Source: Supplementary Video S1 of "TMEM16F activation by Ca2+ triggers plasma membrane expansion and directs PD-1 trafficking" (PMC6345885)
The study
The authors raise cytoplasmic calcium in cultured human Jurkat T cells, with or without the calcium-activated ion channel and phospholipid scramblase TMEM16F, and use microscopy, patch clamp and flow cytometry to follow what happens to the plasma membrane and its proteins.

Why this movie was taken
It shows wild-type (TMEM16F-expressing) Jurkat cells, in a field of many cells, responding to the calcium ionophore ionomycin. Cells are in Ringer's solution (2 mM calcium) with FM4-64, a dye that binds reversibly to membranes and is shown here in greyscale (brighter means more dye signal). 5 µM ionomycin is added at 30 s, so the first frames are before treatment. Single panel; the clock printed at lower right runs from 0 to 300 s over 61 frames, about 5 s apart. Scale bar 10 µm. The supplement does not state the imaging mode for this movie; the methods describe confocal imaging of intact cells.

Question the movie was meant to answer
Does the cell membrane, as seen with FM4-64, change after ionomycin is added, and if so how, when and where?

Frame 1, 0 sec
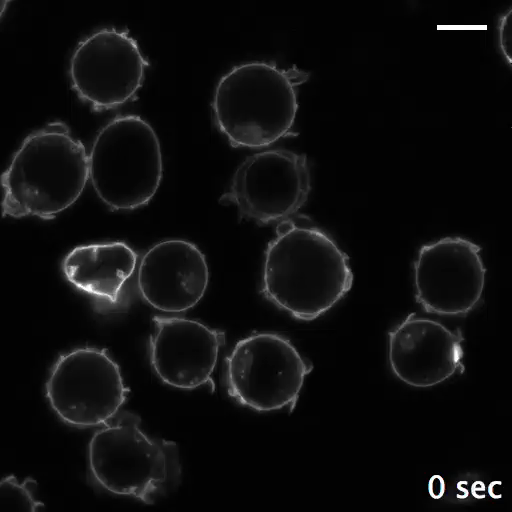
These Jurkat T cells are at rest, before ionomycin, with their plasma membranes apparently intact. A resting T cell keeps cytoplasmic calcium near 100 nM against 2 mM outside, and ATP-driven flippases hold phosphatidylserine in the inner leaflet. TMEM16F, largely inactive at that calcium level, would collapse this asymmetry if opened. Ionomycin will carry calcium in, testing whether the membrane then changes in composition, area or shape.

FM4-64 inserts reversibly into the exposed outer leaflet and does not readily cross the bilayer, so it outlines most cells as a thin, even, dim rim around a dark interior. The cells hold more membrane than a smooth sphere needs: many rims carry short spikes, folds and ruffles, probably actin-supported microvilli and lamellae. Faint internal puncta, often clustered on one side, are probably endosomes that have taken up dye with recycling membrane.

Two features predate the stimulus. One shrunken, angular cell has a much brighter membrane and bright inward structures; it is probably damaged or dying, perhaps with lipid asymmetry already lost, though FM4-64 alone cannot show this. Another, otherwise ordinary cell carries one intense patch at its edge, perhaps piled-up membrane or attached debris. Neither can be credited to ionomycin, and the dim majority provide the baseline.

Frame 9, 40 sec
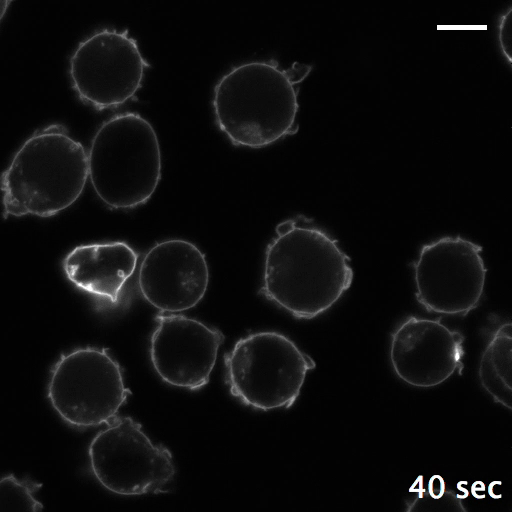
Ten seconds after ionomycin, the plasma membrane has not visibly responded. The settled cells keep thin, dim rims, dark interiors and their spikes and folds, with no general rise in FM4-64 signal and no obvious burst of vesicle shedding or swelling. Calcium is probably starting to enter as the ionophore mixes and partitions into membranes, but no calcium reporter is shown here. TMEM16F needs calcium far above the resting level, and in patch-clamp studies it often activates after a delay, so a lag would be expected.

The cells are still remodelling their surfaces: folds on several cells curl, flatten or draw in, as on the cell just below the round neighbour of the bright, damaged one. This was under way before 30 s, so it is probably ordinary actin-driven ruffling. One weakly attached cell left the field and others drifted through, also starting before addition; their doubled outlines probably come from movement during the scan. The damaged cell and the bright patch persist largely unchanged.

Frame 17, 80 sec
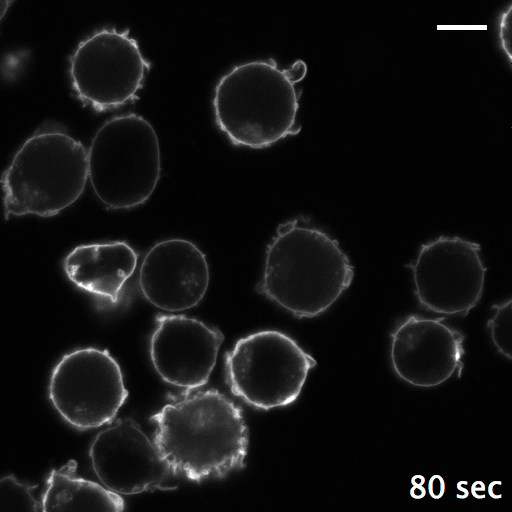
The plasma membrane has begun to respond, cell by cell. The cell right of the central trio and the upper cell at lower left start first, faintly from about 45-50 s, some 15-20 s after ionomycin; the upper spiky, upper central and trio's central cells follow from about 65 s. By now these whole rims bind about 1.5 to 2 times their baseline FM4-64. Cells that have not responded, such as the smooth oval one, dim slightly, probably by bleaching, which argues against a field-wide dye or illumination change. Each cell probably reaches an effective calcium level at its own time.

The brightening cells have not visibly enlarged and their interiors stay dark, so the dye is not flooding in. TMEM16F scrambling probably exposes phosphatidylserine, and FM dyes are sensitive to anionic lipid; newly exposed membrane could add to it. In Jurkat and other cells, scrambling opens surface invaginations held shut by dynamin, with recycling endosomes contributing little (PMC8371123).

The two brightest cells also lose fine spikes and folds, perhaps because calcium dismantles cortical actin, although the upper spiky cell brightens with its spikes intact. The bright, ruffled cell below them arrived around 60 s, so it lacks a baseline.

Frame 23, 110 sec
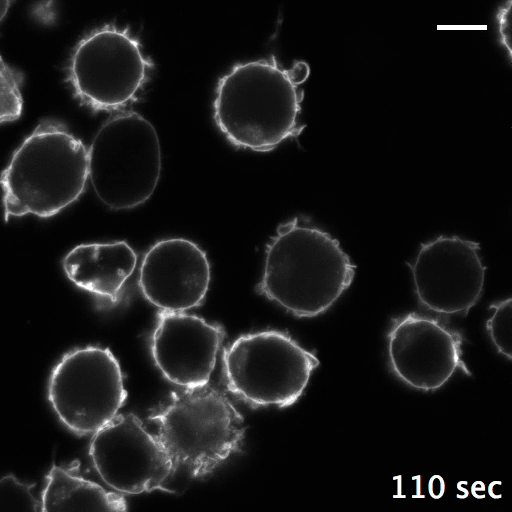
More cells are responding, each on its own schedule. The cell with the edge patch brightens from about 70-75 s and has done most of its rise by 95 s. The round cell beside the damaged one starts at about 80 s and the cell left of the smooth oval one at about 85 s, both still climbing. The earliest responders gain a further 15-45% until about 100 s, then level off, so their dye binding is nearing a plateau. The oval cell stays dim despite touching a responder, so the trigger is probably cell-intrinsic: differences in calcium load or TMEM16F level are plausible.

Responding surfaces are also changing shape. The upper spiky cell's projections become longer and denser, and the cell right of the trio roughens again while its round body stretches into an oval, so the earlier smoothing was not lasting. Membrane is probably being added or redistributed outward, and a weakened cortex could let the body deform, though clear vesicle release is not resolved. Interiors remain dark, so the barrier appears to hold. Puncta fade in the edge-patch cell as its rim brightens, which would fit endosome exocytosis, but they may simply have left the focal plane.

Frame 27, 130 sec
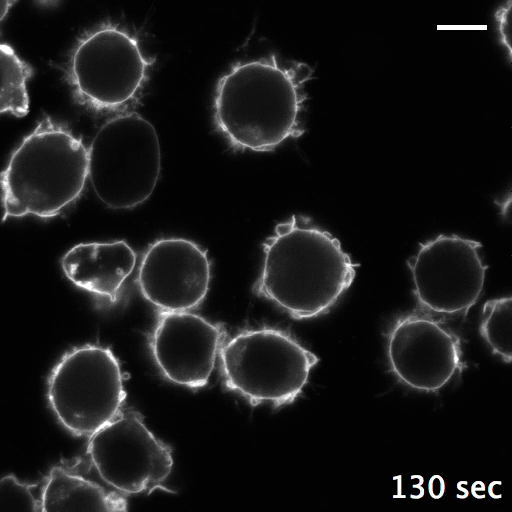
The responding cells are now throwing membrane outward, so the response has moved from brighter dye binding to a change in surface shape. Fine, hair-like projections lengthen from the upper spiky cell, the trio's right cell and the cell with the edge patch, while the round cell beside the damaged one grows short spikes. Small rings appear at the edges of the trio's right cell and the upper cell at lower left, perhaps budding vesicles, though detachment is not shown. Scrambling or newly exposed membrane could be adding outer-leaflet area that bends outward; actin-driven protrusion is also possible.

The large cell right of the round one now doubles its dye binding, and the upper cell of the right-hand pair begins to brighten from about 115 s, while the smooth oval cell stays dim and nearly smooth. The upper central cell's curled ruffle, stable for a minute, frays between 125 and 130 s: its sharp edge breaks up and threads stick out, and the smaller ruffle beside it frays at the same time, as if the support holding these sheets had failed. The ruffled visitor shrank to a surface patch, then vanished by 125 s, consistent with leaving the focal plane rather than bursting. Puncta in the round cell persist, so this cell gives no sign that its endosomes have emptied into the surface.

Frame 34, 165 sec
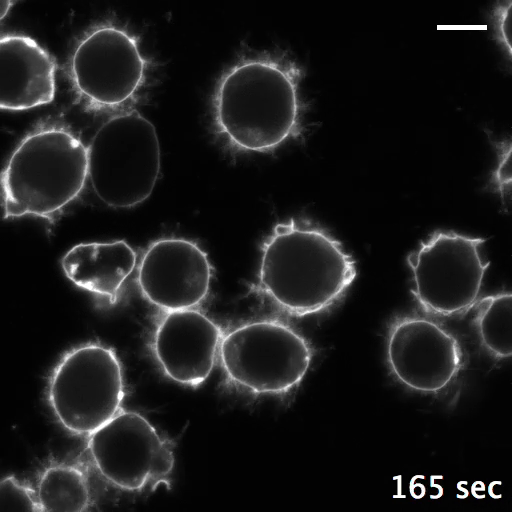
The responding cells are turning coarse surface folds into a dense fringe of fine membrane projections, a shape change that now outpaces further dye binding in all but the latest responders. In the upper central cell the frayed ruffles fall apart into beads and threads within about 5 s, and a hairy halo surrounds the cell by about 150 s, while its outline draws out from round to oval with little change in cross-section area. The trio's right cell loses its lobes and pointed edge in the same way, and the cell left of the oval one replaces its upper folds with fuzz. Stored surface membrane, plus any newly exposed, is probably being drawn into thin tubules or small buds; scrambling and a weakened actin cortex could both favour this.

The edge rings on the trio's right cell and the upper cell at lower left are gone, but shedding, reabsorption and loss of focus cannot be separated. The response remains uneven: the large cell right of the round one and the upper cell of the right-hand pair keep coarse folds as the latter's rim keeps brightening. The oval cell stays dim, but a single small ring now sits on its free flank, from about 145-150 s, perhaps a first bud. Dark interiors in most responders still argue against membrane rupture.

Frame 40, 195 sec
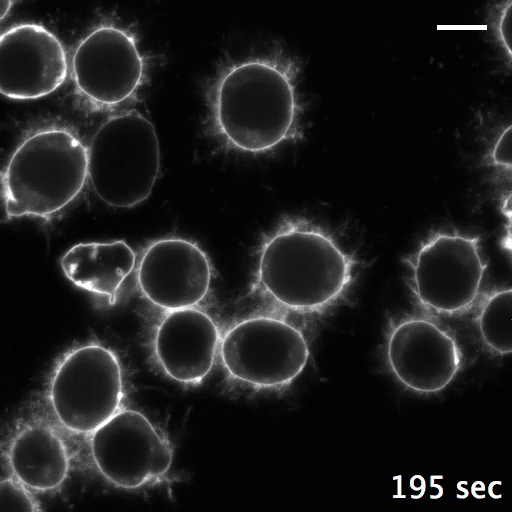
The late responders now make the same conversion, turning coarse folds into fine membrane fringe, so their earlier lag looks more like different timing than a different response. The large cell right of the round one loses its top loop by about 185 s and most of its right-hand folds by 195 s, and ends with a hairy halo around a smoother, more oval body. The upper cell of the right-hand pair is partway there, its long spikes shortening as fuzz appears, and the lowest cell of the lower-left pair frays its hooked fold into threads.

Fringes now fill the gaps within the trio as a haze of fine projections, perhaps including shed vesicles, though release is not resolved. Membrane is probably moving from folds, and perhaps from newly opened reserves, into tubules or buds. The bodies change outline more than cross-section area, so loss of cortical support explains the reshaping more simply than water loss, although volume cannot be read from one plane.

The oval cell stays dim, with one ring on its flank and a small bump at its top. The hazy cell at the lower left drifts up from the lower edge already fringed, having lost its coarse ruffles there before 165 s, so its halo belongs to its own earlier response.

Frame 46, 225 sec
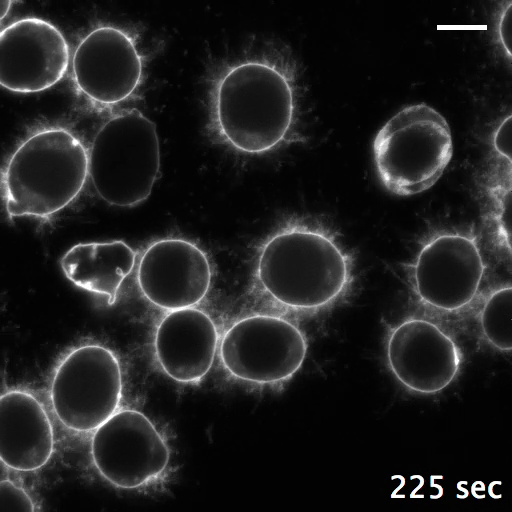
The responding cells have mostly finished remodelling, and the stragglers are now completing the same conversion. The upper cell of the right-hand pair draws in its coarse spikes and angular corners over the whole interval, leaving a rounder rim with finer fuzz. The lowest cell of the lower-left pair loses the partitioned bulge on its side, which flattens into the main outline or leaves focus, while its edge threads become a short fringe. Elsewhere rims and body outlines barely change, so reshaping has largely stopped and dye binding looks close to a plateau.

Faint specks and threads lie in the gaps between cells, perhaps shed vesicles or detached tubules, but no release is caught. Interiors stay dark, so fringed cells still seem to hold their barrier.

The oval cell is beginning to stir after more than three minutes of ionomycin: a second small bud joins the first at its upper edge, the ring on its flank persists, and its free rim has crept to about a quarter above its lowest level. Low TMEM16F or weak calcium loading could explain so slow a start. The bright cell above the right-hand pair arrived suddenly; its doubled outline probably reflects movement during the scan, so it has no baseline.

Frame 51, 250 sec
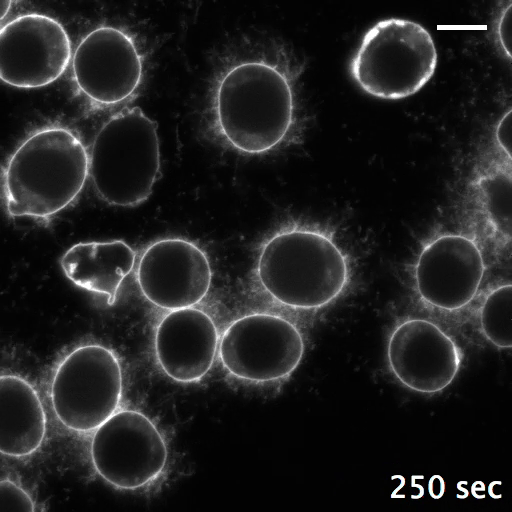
The last holdout is committing to the response: the oval cell's few buds enlarge and multiply along its upper edge, beads crowd its base by 250 s, and its rim brightens by about a fifth over the interval. It is therefore slow rather than unable to respond, perhaps because calcium loaded gradually or its TMEM16F was low. In other work TMEM16F-dependent expansion proceeds slowly when free calcium is only 0.3-1 µM (PMC8371123), so a modest calcium rise would fit. Its rim is still dimmer than its neighbours', so scrambling or membrane addition is probably only beginning.

The established responders are finishing. The lowest cell of the lower-left pair rounds out its remaining side bulge, and the upper cell of the right-hand pair loses most of its longer spikes; rim brightness and body size barely change elsewhere.

More specks and short threads now lie in the open spaces, especially at the upper right. Most do not reappear in the same place 5 s later, unlike attached spikes, so they are probably free vesicles or tubule fragments, though the moment of detachment is not caught and some could have drifted in. Dark interiors still argue against rupture.

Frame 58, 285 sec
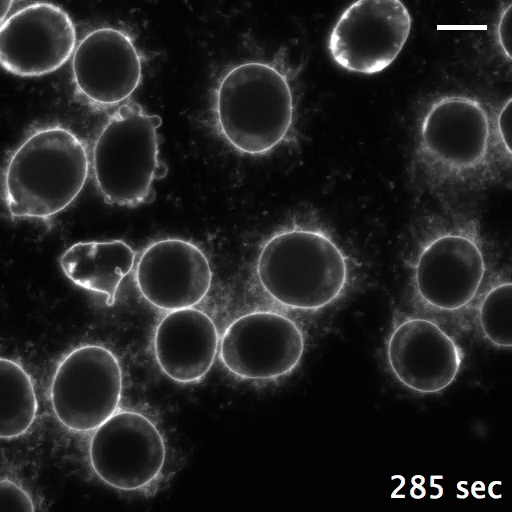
The oval cell has now fully joined the response, and fast: its rim nearly doubles its FM4-64 binding between 250 and 285 s, the same gain its neighbours made much earlier. It does so with blebs rather than the fine fringe seen on them. Buds along its upper edge, right flank and base swell into thin-walled, dark-centred blebs, some about 2-3 µm across, while its body cross-section shrinks by about a tenth. Local weakening of the membrane-cortex attachment probably lets cytoplasmic pressure inflate them, with scrambling or newly exposed membrane perhaps supplying area. The small rings seen on earlier responders may have been a briefer version of this stage. The blebs still appear attached, so they are not evidence of shedding.

Established responders keep stable rims and dark interiors, but some fringes thin, most clearly on the upper central cell, while specks persist between cells and keep changing position from frame to frame. A fringed cell drifting in from the right leaves haze behind that then fades. This strengthens the case for detached membrane, although trailing tubules or focus changes could contribute. Neither drifting bright visitor nor new arrival has a baseline.

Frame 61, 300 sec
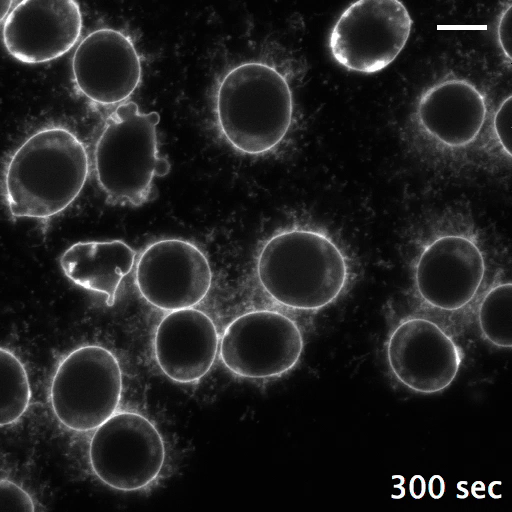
The oval cell's dye binding has caught up with its neighbours' relative gain, at about twice its starting level, and is levelling off, while its shape is still changing. Its blebs stay attached, the upper ones widening and the flank bleb growing; its base crowds with small buds and its rim grows rougher as the body cross-section shrinks further, to roughly 85% of its starting area. Membrane is probably still being redistributed outward while the cortex loosens, and the new roughness hints that it may yet approach its neighbours' fringed state.

Established responders keep bright rims, stable bodies and dark interiors, so they show no sign of rupture. Specks and short threads now lie throughout the spaces between cells, and the drifting fringed cell leaves a thinning haze behind it. Shedding of vesicles or tubule fragments is the likeliest source, although part of their apparent increase reflects a sharper final frame.

Over 270 seconds of ionomycin, the cells therefore responded asynchronously, gaining dye binding, then remodelling their surfaces outward. That fits TMEM16F scrambling with exposure of reserve membrane, and perhaps some exocytosis, but TMEM16F-lacking cells are needed to assign its role.

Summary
Resting Jurkat cells hold reserve membrane in folds and spikes, keep phosphatidylserine inside and bind little FM4-64 (0-30 s). Ionomycin, added at 30 s, lets calcium in. Raised calcium can open TMEM16F, which scrambles lipids, and can also drive exocytosis and weaken cortical actin.

After a lag of about 15-20 s, the cells responded one by one. Two rims began to brighten at 45-50 s, and all but one of the settled cells followed between about 60 and 120 s, each ending near twice its baseline. From about 110 to 165 s, early responders turned coarse folds into dense, fine fringes, one ruffle falling apart within about 10 s, and several round bodies became oval with little change in cross-section. Later cells converted by about 250 s. Rim dye binding neared a plateau, and specks accumulated between cells, probably shed vesicles or tubule fragments. The oval cell showed a first small bud at about 145-150 s and brightened only slowly until 250 s; its rim then nearly doubled by 285 s as it blebbed. Sharp rims and dark interiors argue against gross rupture.

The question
Yes, the membrane changes. Compared with 0 s, whole rims bind more FM4-64 by 110 s, and the surface is remodelled outward into fringes by 165-250 s. The change starts about 15-20 s after ionomycin, is asynchronous, and occurs around the whole perimeter rather than at one site. Cells awaiting their turn dimmed slightly while neighbours brightened, which argues against a field-wide dye or illumination effect.

The movie answers when, where and how the surface looks clearly, but the mechanism only partly. FM dyes are sensitive to anionic lipid, and other work attributes most of the added membrane to dynamin-held surface reserves opened by scrambling, with little from recycling endosomes (PMC8371123). Stronger dye binding, opened reserves, unfolding and exocytosis could all contribute here. The study's companion movie with a phosphatidylserine probe shows wild-type cells lighting up with a similar short lag and wide spread in timing, which supports scrambling. In the PD-1 movies the one TMEM16F-lacking cell smooths and forms internal vacuoles without blebs or fringe, but that is a single cell with a different label. This movie itself has no vehicle control and no TMEM16F-lacking cells, so TMEM16F's role remains open.

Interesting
1. The oval cell made its main response more than three minutes late despite touching responders, and it blebbed instead of fringing. It began with few folds, so membrane reserve, cortical attachment, calcium loading or TMEM16F level could matter. The delay is certain, but this is one cell. Imaging calcium, actin and tagged TMEM16F together in single cells would test this.

2. Coarse folds became fine fringes, and specks then appeared between cells. Most specks in open gaps do not reappear in the same place 5 s later, unlike attached spikes, so many are probably free. Fringes may be tubules that fragment into vesicles. The conversion is clear, but the moment of detachment was never caught. Faster volumetric imaging with annexin V, plus vesicle collection, would test it.

3. Puncta fade in some responders, such as the edge-patch cell, but persist in others, such as the round cell, so endosome fusion is at most part of the response. A faint cytoplasmic haze outlines darker, probably nuclear, centres from about 160 s, but interior signal scarcely rises after that in the early responders, giving little support for slow dye entry. Confidence is low because focus changes and blur from bright rims could contribute. A pH-sensitive endosomal cargo, dye washout and an impermeant nuclear dye could separate these.

